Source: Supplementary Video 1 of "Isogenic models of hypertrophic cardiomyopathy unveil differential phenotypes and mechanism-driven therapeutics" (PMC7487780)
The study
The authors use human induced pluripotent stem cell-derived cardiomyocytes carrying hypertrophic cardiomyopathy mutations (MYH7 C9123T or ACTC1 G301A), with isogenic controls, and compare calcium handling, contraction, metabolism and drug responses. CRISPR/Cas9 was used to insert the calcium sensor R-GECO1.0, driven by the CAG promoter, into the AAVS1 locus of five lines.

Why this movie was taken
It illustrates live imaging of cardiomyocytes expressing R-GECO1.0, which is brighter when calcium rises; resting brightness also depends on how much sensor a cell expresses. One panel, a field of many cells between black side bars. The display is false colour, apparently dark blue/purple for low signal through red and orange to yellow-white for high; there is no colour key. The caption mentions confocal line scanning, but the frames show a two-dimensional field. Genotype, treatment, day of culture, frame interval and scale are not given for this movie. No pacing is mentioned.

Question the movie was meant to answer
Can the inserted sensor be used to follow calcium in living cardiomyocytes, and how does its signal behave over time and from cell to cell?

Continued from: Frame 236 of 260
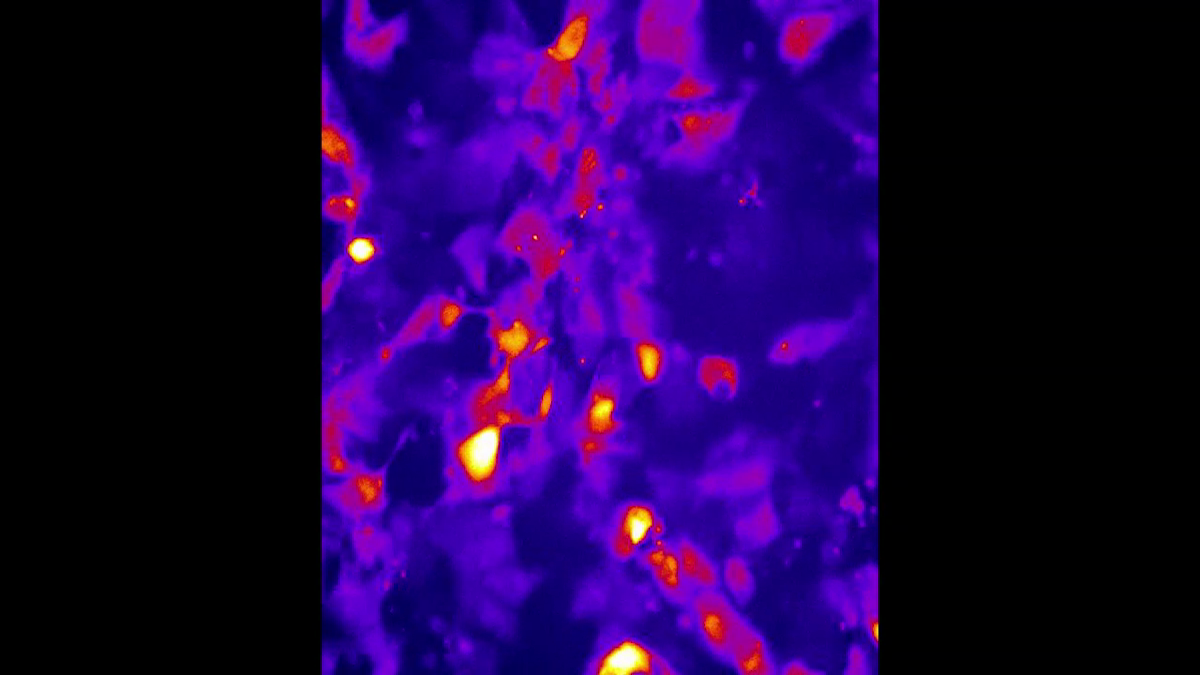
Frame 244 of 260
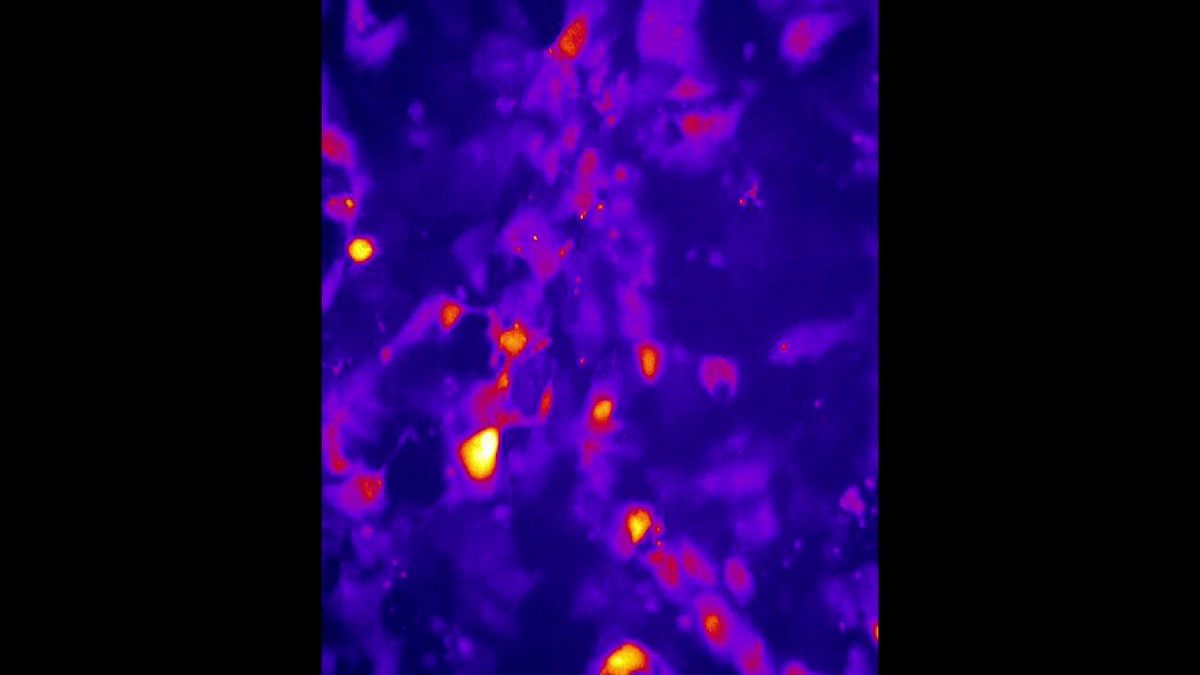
The cardiomyocytes are returning to rest, with SERCA and the sodium-calcium exchanger probably lowering cytosolic calcium. R-GECO1.0 falls across most of the field in one sampled step by frame 241, then stays essentially unchanged through frame 244, probably because the image repeats. The upper elongated cell now loses much of its signal, after the large central cell had begun to dim, repeating its later timing. The round cell leaves saturation in this same step.

Between the left-edge and large central cells, a wedge-shaped faint cell and a broad diffuse area lose signal too. Thin or out-of-focus cardiomyocytes here could help link the brighter cells, although blurred light from neighbours could contribute and coupling is not shown.

In the lower elongated group, an oval core nearly holds its signal while the cytoplasm around it dims, compatible with slower nuclear clearance or greater thickness. The small cell beside the group remains almost constant, so it contributes little to the shared transient.

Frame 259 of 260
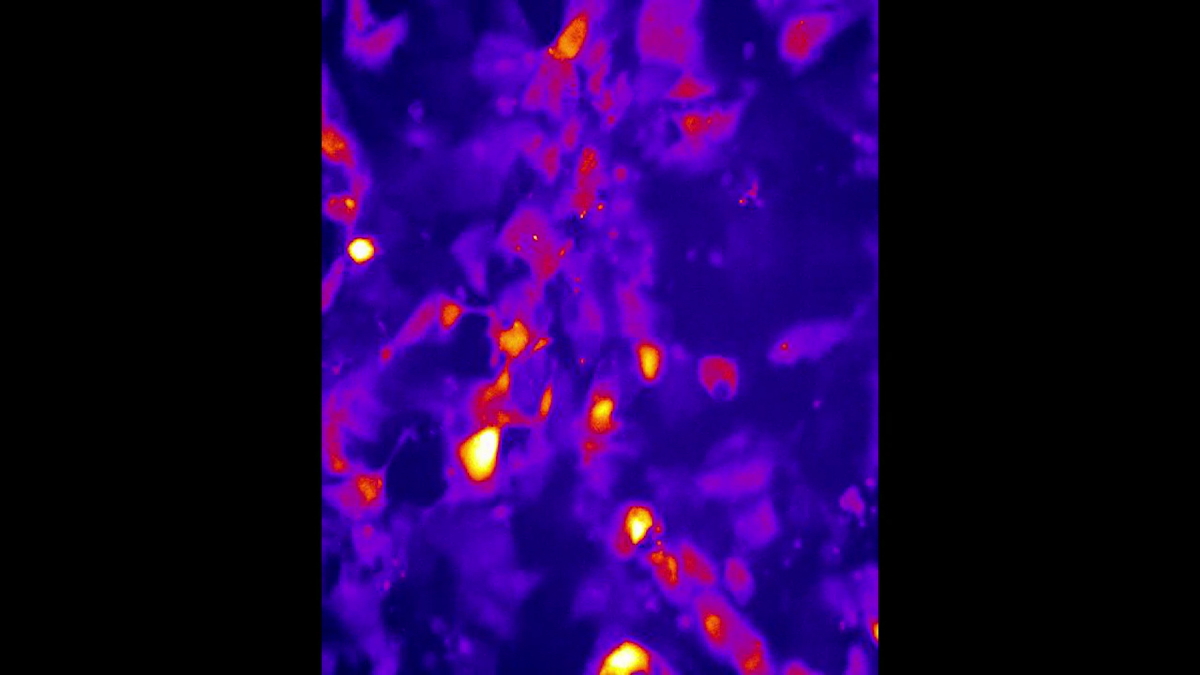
The cardiomyocytes fire another shared beat and begin to relax. R-GECO1.0 is up across the field by frame 247, about 20 frames after the last sampled upstroke. The left-edge cells, crescent-shaped cell and lower elongated group are already bright then, while the round cell, narrow cell above the centre and upper cells brighten further by frame 251, as the lower group fades. By frame 257 the large central cell has dimmed strongly, probably through SERCA and the exchanger, while the round cell stays saturated.

The broad faint area between the left-edge and central cells rises in step with the left-edge cells and, like them, gains further by frame 251. Out-of-focus cardiomyocytes with their own transients could produce this, but blurred light from the bright neighbours would follow the same course, so the source and any role in conduction remain unproven.

Across the movie, 14 shared upstrokes come about 18 frames apart. The sensor reports repeated calcium cycles and cell-specific timing, but not absolute calcium or genotype effects.

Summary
These stem cell-derived cardiomyocytes fire repeatedly as a coordinated network. In cardiomyocytes generally, an action potential admits calcium, ryanodine receptors release more from the sarcoplasmic reticulum, and SERCA and the sodium-calcium exchanger then remove it. R-GECO1.0 reports the resulting rise and fall, but not the individual transporters.

Shared upstrokes were sampled near frames 11, 26, 46, 62–66, 81, 101, 116–121, 136, 156, 172–177, 191, 211, 226–232 and 247. That makes 14 upstrokes about 18.3 frames apart. Individual intervals read as 15–20 frames because new images arrive every five frames. Nearly the same phase returns every 55 frames, or three beats, to within about two frames, so the rhythm is close to regular.

Most of each rise usually fits within one sampling step, while recovery takes longer. Near-synchrony suggests gap-junction coupling, although frames 62, 116, 172 and 226 catch some cells rising before others. Most transients change little in size to the end, without progressive calcium build-up; a slow fade in a few bright structures may be mild bleaching.

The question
The movie answers clearly that the inserted sensor can follow repeated calcium cycles in living cardiomyocytes. Most cells brighten and fade together, as between frames 43 and 46 or 209 and 211, while isolated puncta barely change. In the large central cell, a punctum stays in place as the cytoplasm brightens, so a large focus shift is unlikely to create that rise.

It answers partly how the signal differs between cells. Order of activation and recovery can be compared (frames 62–66, 116–121, 172–177, 226–232), but rise times within one beat are unresolved and some peaks saturate. Resting brightness mixes calcium with sensor amount and thickness; in related reporter lines, expression from this locus varies between cells and can be silenced during differentiation (PMC7401084). Absolute calcium, genotype effects and contraction cannot be judged.

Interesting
The lower elongated group and a compact central cell repeatedly lead, with the crescent-shaped cell next (frames 62, 116, 172, 226). The spread across the field takes roughly 3 of the 18 frames in a beat. The leaders may lie near a pacemaker or the entry point of conduction. I am moderately confident in the order, less in the cause; slow scanning could distort the delays. Faster imaging with a voltage dye, gap-junction block and ablation of the leading cells would test it.

The upper elongated cell reaches its sampled peak one image after the large central cell in 10 of 14 beats, and in the same image in the other four. Its rise is later and slower, while its fall takes about as long, so its late recovery probably reflects late activation or slow release more than weak clearance. I am confident of the delay, not its mechanism. Simultaneous voltage and calcium imaging, and caffeine pulses to test stored calcium, would separate these.

The small cell beside the lower group barely changes through beats that strongly brighten its neighbours, and its slight changes follow theirs. It could be a non-cardiomyocyte, an uncoupled or unresponsive cell, or one catching light from its neighbours; I am unsure which. A cardiomyocyte marker such as troponin staining, and local calcium release to test the sensor, would distinguish them.

